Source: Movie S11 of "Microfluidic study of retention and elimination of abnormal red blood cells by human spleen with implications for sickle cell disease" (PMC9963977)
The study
The authors build an oxygen-controlled spleen-on-a-chip. One module has narrow slits; the other (M-Chip) has macrophages cultured on the floor of a blood channel, under a gas channel that sets the oxygen level. They use it to test how healthy and sickle cell disease red blood cells (RBCs) are retained and processed.

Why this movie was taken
It belongs to the M-Chip phagocytosis assay, which compares RBCs of different type and shape under normal and low oxygen. Here, RBCs from homozygous sickle cell patients (SS RBCs) that have sickled (hemoglobin S polymerized inside them) are filmed with human THP-1 macrophages under hypoxia. Single greyscale view, with no fluorescent marker. The movie is sped up 64×; no clock or scale bar is visible in the first and last frames, and the frame interval is not given. The exact oxygen level for this movie is not stated (2% O2 is the hypoxia used elsewhere in the paper).

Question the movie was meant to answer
What happens between a macrophage and sickled RBCs under hypoxia, in what steps, and how do the shapes of the RBCs change, if at all?

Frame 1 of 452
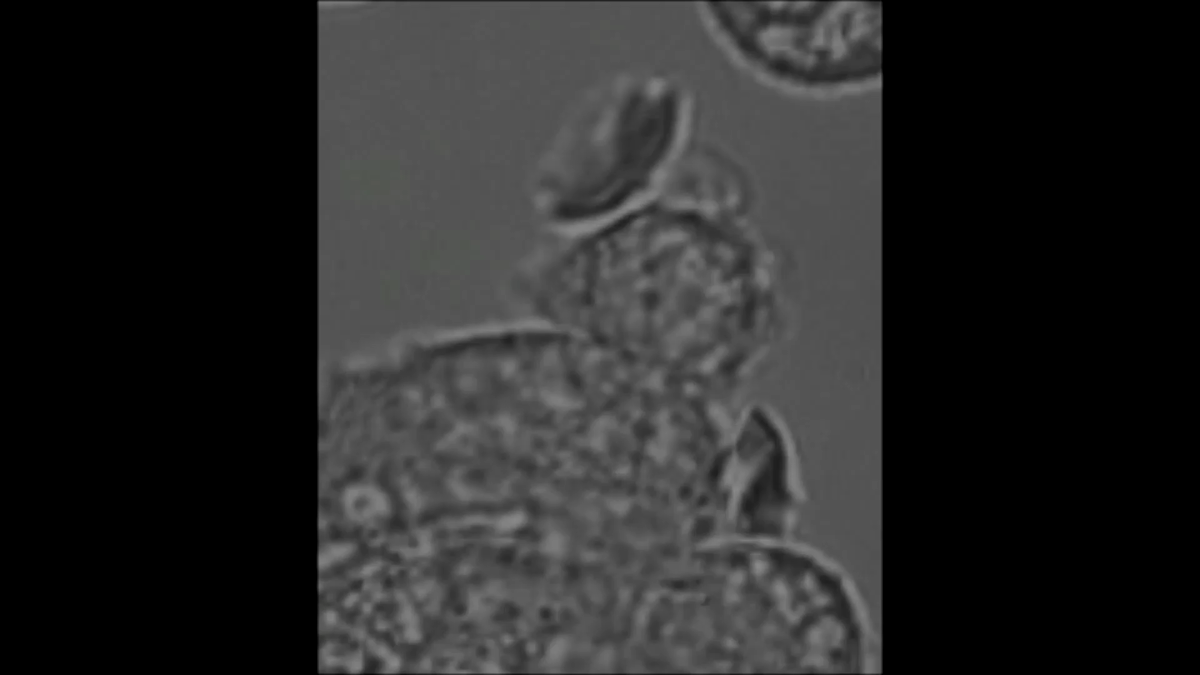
THP-1 macrophages stand in here for the splenic red-pulp macrophages that clear damaged red cells, and they are meeting sickled SS RBCs under low oxygen. Deoxygenated hemoglobin S polymerizes into stiff fibers that push the RBC membrane into elongated or pointed forms. From other work, sickling also exposes phosphatidylserine and promotes band 3 clustering and IgG binding, which macrophage receptors can recognize. Adhesion would then lead to an actin-driven phagocytic cup, closure into a phagosome, and digestion. The assay asks whether rigid, angular cells pass through these steps, and whether they keep their shape.

At this moment the system appears to be at the contact stage. The macrophages form a crowded group with granular, vesicle-rich cytoplasm, and one rounded granular cell or lobe projects from it with thin, ruffle-like membrane at its edges. A smooth, dense, elongated RBC with tapered ends lies along the tip of this projection, and a second, sharply pointed RBC sits in the cleft between macrophage bodies farther down. Both shapes fit polymerized hemoglobin S. Most of each RBC's outline still lies outside the macrophages, so neither is clearly engulfed, although the lower one may be partly covered at its base. One frame cannot separate firm adhesion from simple touching; whether the RBCs stay put as the macrophages move will tell.

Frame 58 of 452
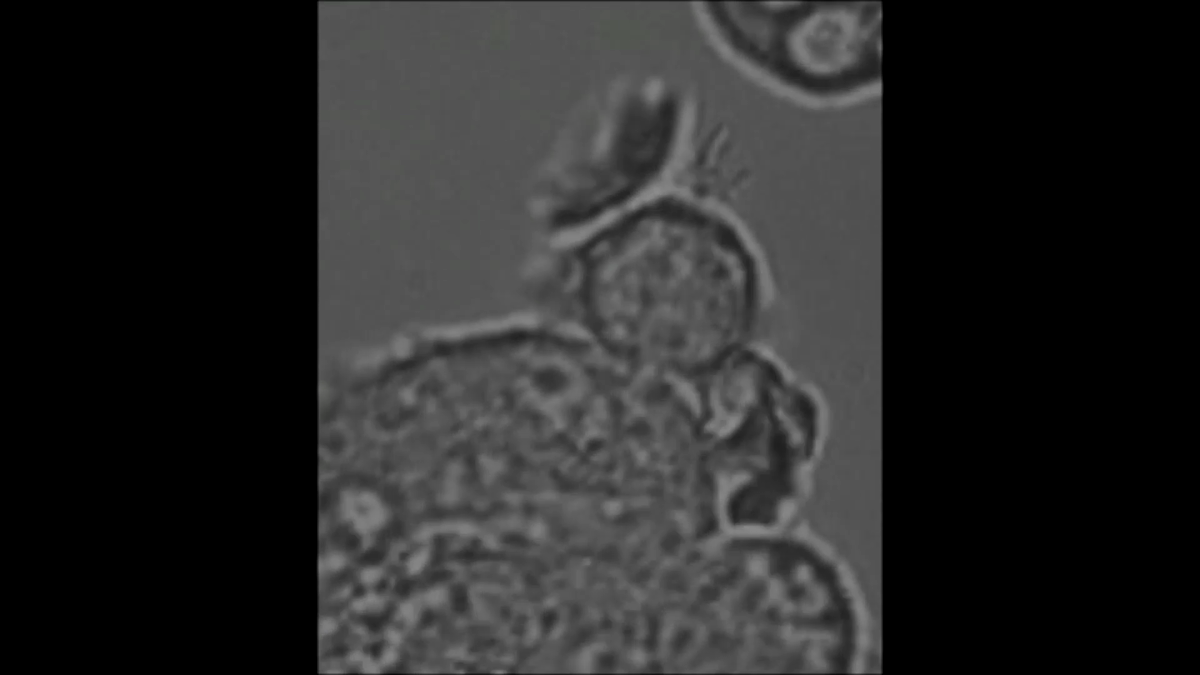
Both sickled RBCs are now firmly held but not yet internalized: each has kept its place against the macrophages while the cells around it moved, which favours adhesion over chance touching. The RBC in the cleft first turns and shows more of its angular face when a bulkier, out-of-focus cell lands on it and is swept away; its corners and straight edges persist. This looks like a rigid body pivoting on its attachment, as expected if hemoglobin S stays polymerized. The elongated RBC likewise keeps its form.

The macrophage lobe beneath the elongated RBC loses its broad ruffle and rounds up with a smoother edge, while fine, mobile filaments appear beside the RBC. These are probably actin-based filopodia or retraction fibers probing nearby, but no cup climbs around the RBC.

A second free cell, folded and probably another RBC, has just drifted in from the open fluid and settled against the cleft RBC. It comes from the same side as the earlier visitor, so flow probably delivers both. How long it stays will show whether it has bonded.

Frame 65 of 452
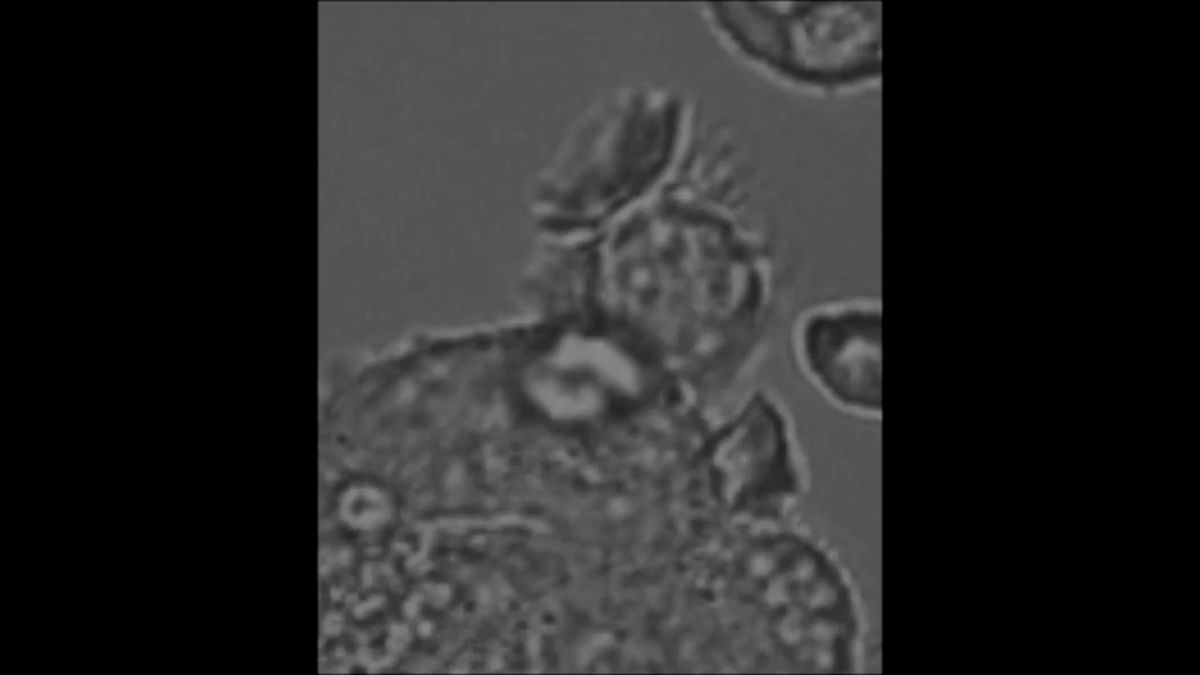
Firm adhesion now separates from transient contact. The folded cell over the cleft RBC turns round and ring-like while staying there, then leaves abruptly, and a similar thick, ring-like body appears at once over the large macrophage, beside the base of the rounded lobe. The simplest reading is one loosely attached cell, probably an RBC, that let go and was carried across the macrophage in the direction it had come. Its sudden arrival and blurred, high-contrast look place it above the macrophage rather than in a phagosome, though a single view cannot prove this.

The cleft RBC stays behind, still pointed and straight-edged, so its bond outlasts the visitor's and its hemoglobin S has probably stayed polymerized. The elongated RBC also holds its place. Neither is enclosed by a cup. The rounded lobe's rim looks more uneven and its filaments clearer, but a focus shift may contribute.

A smoother-edged cell, probably a less sickled RBC, has arrived nearby but touches no macrophage.

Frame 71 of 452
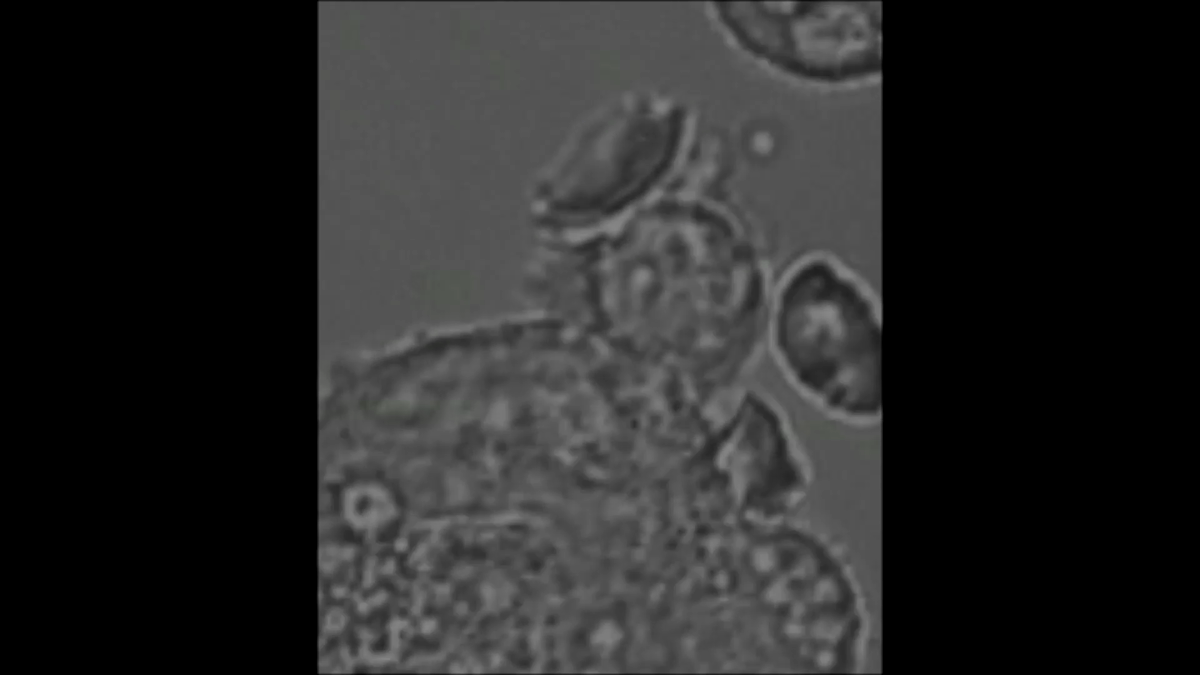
A third RBC is now reaching the contact stage. The smooth-edged cell drifts to the side of the rounded macrophage lobe, then slows and swings steeper there, its rim almost or just touching the lobe. The lobe sends out no visible protrusion to fetch it, so flow or drift probably made this encounter. Slowing and pivoting would fit a first weak bond, but crowding could also slow it. More of the cell is visible now: a plump oval with a slightly tapered end, less distorted than the cleft RBC.

The ring-like body vanishes at once, leaving the macrophage's granular cytoplasm undisturbed. This supports an unattached cell passing above, not a phagosome.

Both captured RBCs hold on without a cup. The elongated one shows its spindle outline more fully, probably through a small tilt or focus shift rather than loss of hemoglobin S polymer. The filaments beside it shorten into a stubby cluster, perhaps retracting, although defocus could contribute.

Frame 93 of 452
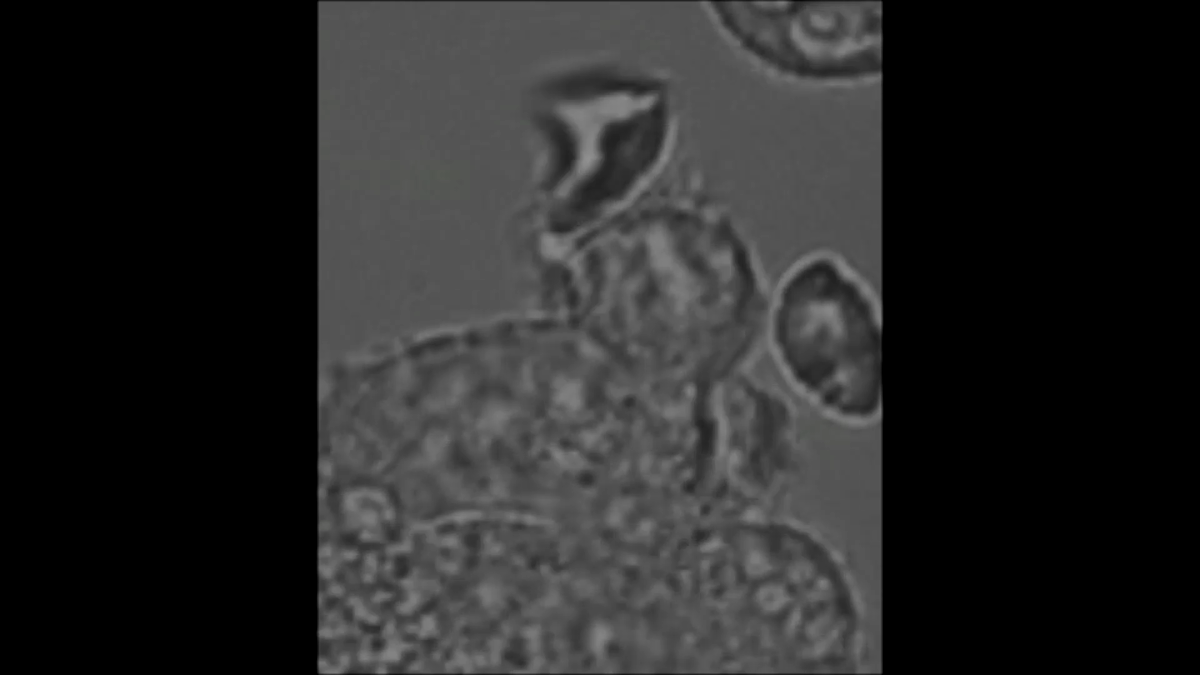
The two captured RBCs are being reoriented at their attachments, and the cleft RBC appears to be working loose rather than being engulfed. It keeps its angular face until it turns abruptly, late in this interval, to a narrow, nearly edge-on form. Its lower end lifts clear of the macrophage beneath it, and it then swings until only one side lies along the border of the large macrophage. Its contrast drops as it tilts, but no macrophage sheet climbs over it and no cup is visible. A stiff cell hinged on one remaining patch of adhesion would move like this, and flow could supply the force.

The RBC on the lobe narrows gradually while its lobe-facing edge and lower tip stay in place, as expected if a stiff cell rolls about an adhesive seam. The broad, folded, blurred form now seen over it is probably a second, free cell passing by: one frame earlier an irregular cell was squeezing between the lobe and the plump RBC. True unsickling is not needed to explain it.

The lobe briefly extends a thin membrane veil along its outer side, then withdraws it, probably actin-driven ruffling. The plump RBC stays parked beside the lobe, so its earlier drift has ended, but no protrusion has gripped it.

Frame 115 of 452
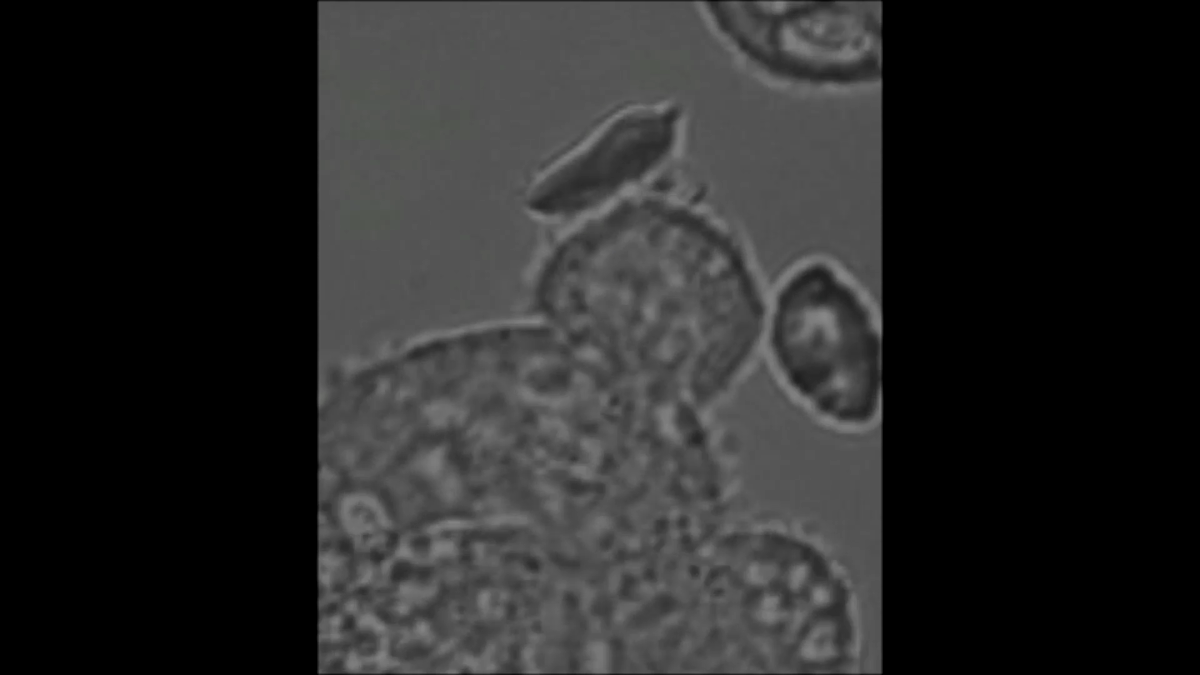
The cleft RBC's capture ends in release rather than uptake. The RBC swings out to show a broad, angular face, held only along one side at the border of the large macrophage. It then lifts into a rounded, bright-centred form, appears one frame later as a similar blurred body over the large macrophage, and is gone in the next, leaving open fluid and a macrophage edge with fine projections. It was most simply peeled off and carried over the macrophage, as the loosely held visitor was earlier; a second cell knocking it free would look similar. No cup closes and no RBC-sized phagosome appears. A small dark streak remains at the border, probably a membrane fold, though a retained RBC fragment is possible.

The RBC on the lobe is a compact, pointed spindle as soon as the broad body leaves. That body was therefore a passing cell, and the spindle's hemoglobin S has probably stayed polymerized. It settles to a shallower angle while dark, stubby protrusions gather between it and the lobe tip, perhaps actin-based probes or tethers.

The lobe slowly spreads and forms a blunt corner against the plump RBC. This may be local adhesion or protrusion, but neither RBC is being enclosed.

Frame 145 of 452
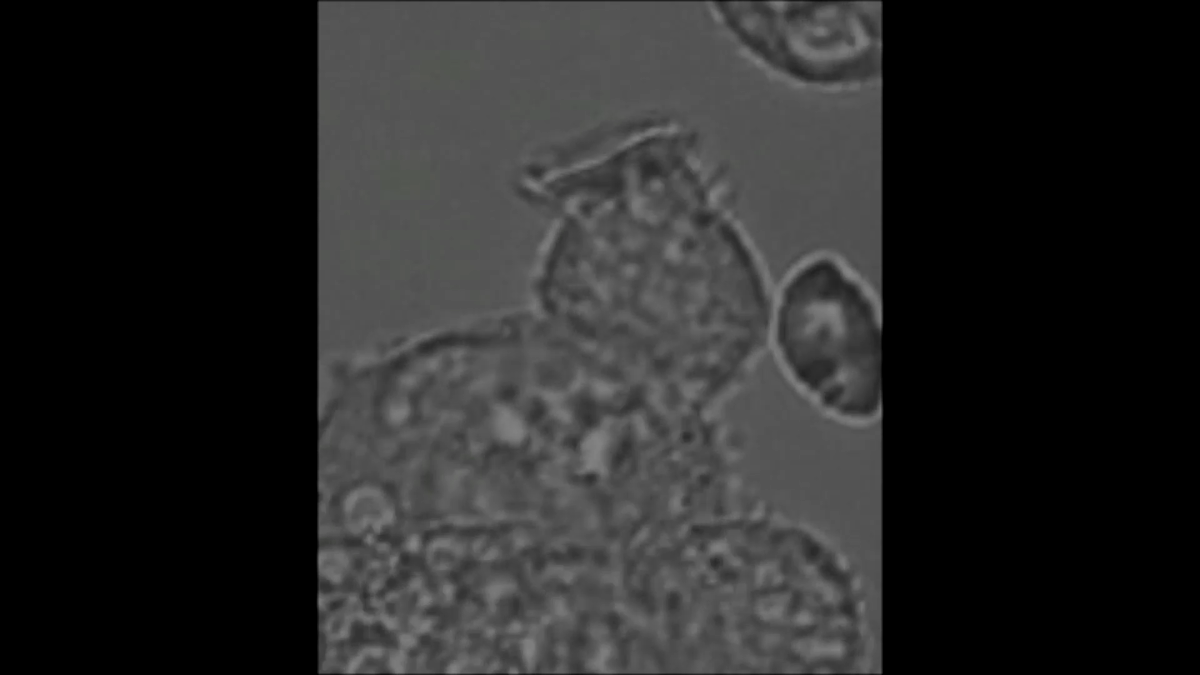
The macrophage lobe is turning a narrow attachment into a broad contact with the sickled RBC, the strongest sign so far that uptake may be starting. Its rounded tip first flattens beneath the RBC, then pushes outward, so that granular cytoplasm now reaches the RBC's underside and one end. Actin polymerization probably drives this advance, with spiky protrusions now standing on the lobe's shoulder, where the stubby probes had gathered.

The RBC's dense body thins to a bright seam, briefly recovers, then fades again as its lower half merges visually with the lobe. Membrane may be spreading over it, but tilting or local defocus fits the reversal better than complete engulfment. Its long axis and tapered outline persist, giving no clear sign of unsickling.

The plump RBC stays beside the lobe uncovered, so the advance is directed at the sickled cell. Pale vesicle-like areas become more distinct in the large macrophage, possibly vacuoles merging or coming into focus; none is demonstrably a phagosome holding an RBC.

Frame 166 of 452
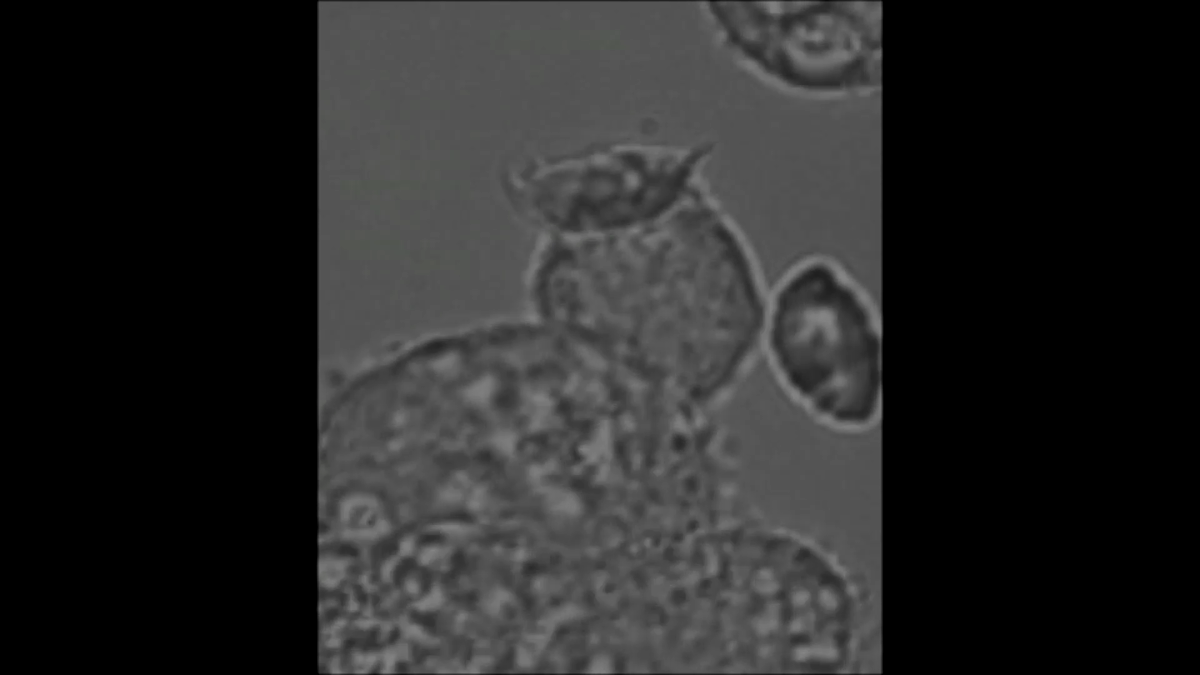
The sickled RBC is settling into a shallow seat on the macrophage lobe, still short of enclosure. Its dense body returns steadily below the thin seam and becomes a broad, mottled lens whose lower face presses into the lobe tip, while its long axis swings flatter. This regained outline means the earlier merging was mostly tilt or overlap, not uptake. A stiff cell rolling onto its broader face would look like this, though some loss of hemoglobin S polymer cannot be excluded.

The shoulder spikes shrink as a sharp horn emerges at one RBC end and a faint curved film appears at the other. The horn could be a sickle tip or an adhering macrophage filament; the film may be a thin cup lip, or an out-of-focus RBC edge.

The large macrophage keeps almost the same contour at the lobe's base while its pale vesicles rearrange, so its visible activity here is probably organelle traffic rather than a shape change. The plump RBC remains beside the lobe, unwrapped.

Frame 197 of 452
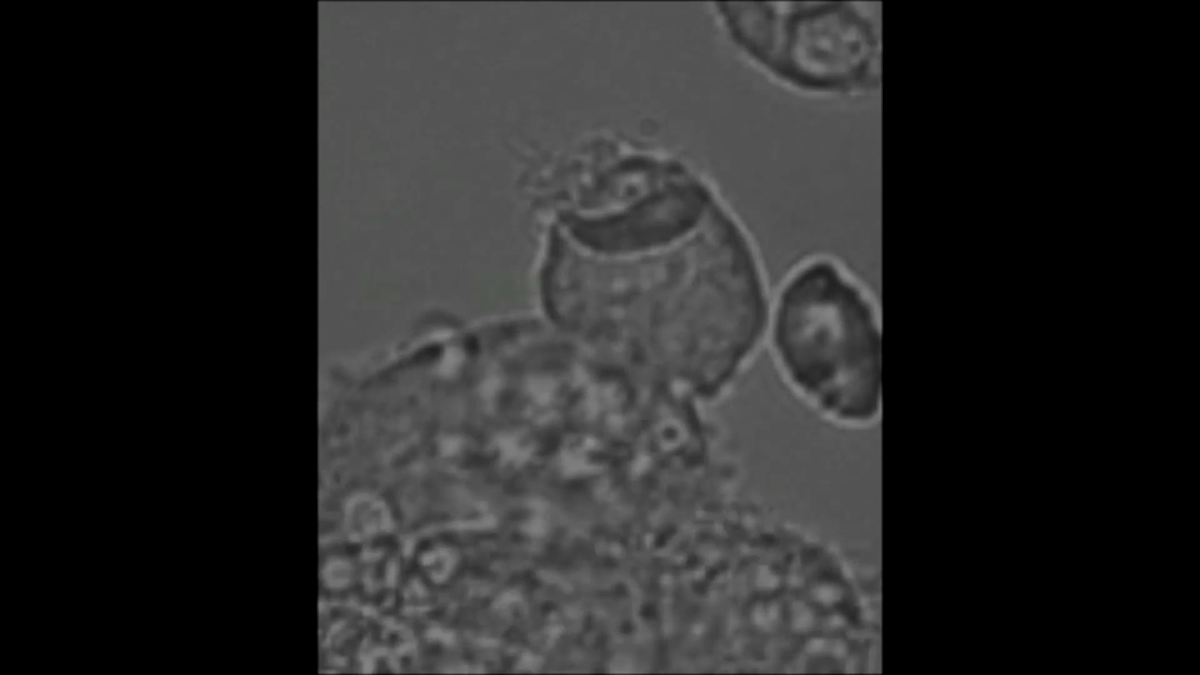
The macrophage lobe is now engulfing the sickled RBC: a phagocytic cup has formed, the first convincing step beyond adhesion. The RBC sinks steadily into the lobe tip while the lobe's margin rises past one RBC end and curves over it as a continuous outline. At the other end, the faint film breaks into mobile ruffles and fine filaments that gather above the RBC, so it was more likely macrophage membrane than a defocused RBC edge. Actin polymerization probably drives both the smooth climb and the ruffling. The ruffled side gives no sign of a finished seal, so closure remains unproven.

The RBC goes from a mottled lens to a dense, smooth crescent, bowed into the lobe with pointed ends. It may be bending under the cup, or showing a curved sickle face as it rolls; neither requires loss of hemoglobin S polymer. The horn disappears as the margin advances, either covered or withdrawn.

The plump RBC, still beside the lobe, draws no cup, so engulfment stays local to the sickled cell.

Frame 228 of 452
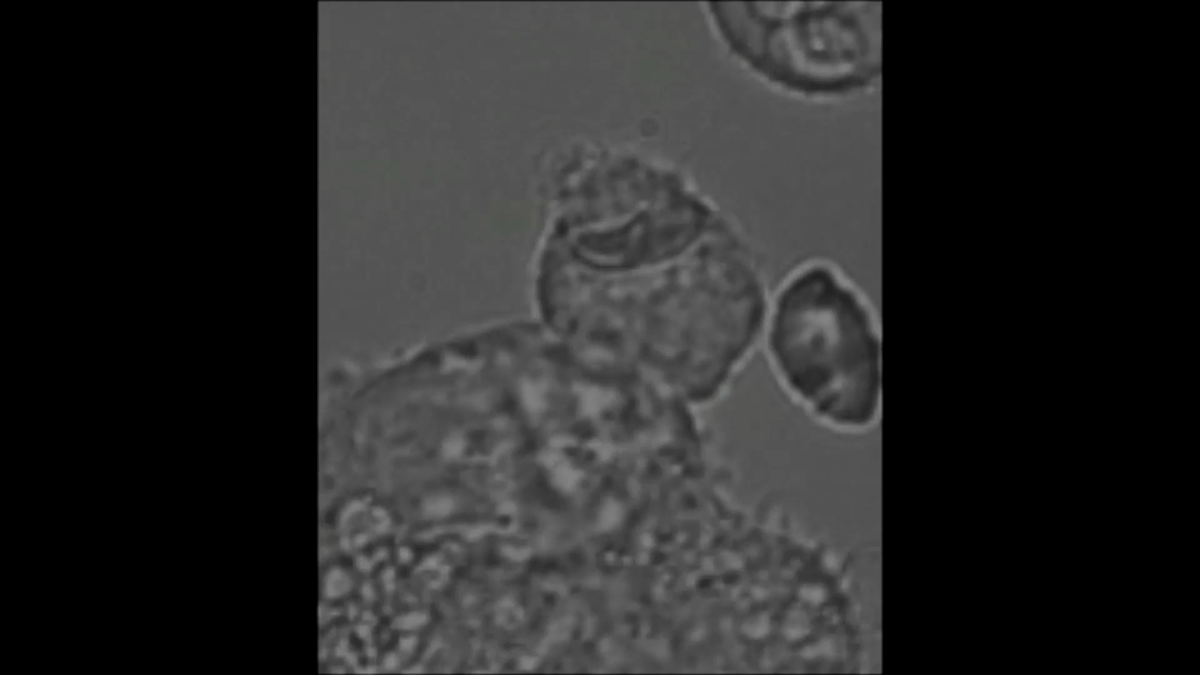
The macrophage lobe is consolidating its cup around the sickled RBC and is probably nearing closure. The loose ruffles and filaments above the RBC draw in gradually and fill out into a compact, granular cap, while the notch between this cap and the lobe smooths over. Macrophage material now lies on both sides of the RBC, as expected if actin-driven membrane folds are merging. Fine ruffles persist at one shoulder, and the RBC's far end still reaches the outer edge, so a sealed phagosome is not proven.

The RBC loses its uniform dark density in steps: a curved line appears inside it and sharpens into a smaller, pointed crescent beside a paler portion. The cup may be folding or compressing the cell, or overlying membrane may be masking it. Hemoglobin loss or depolymerization is possible but not shown, and the elongated form persists.

The large macrophage's pale vesicles keep regrouping, whereas the plump RBC stays unengulfed.

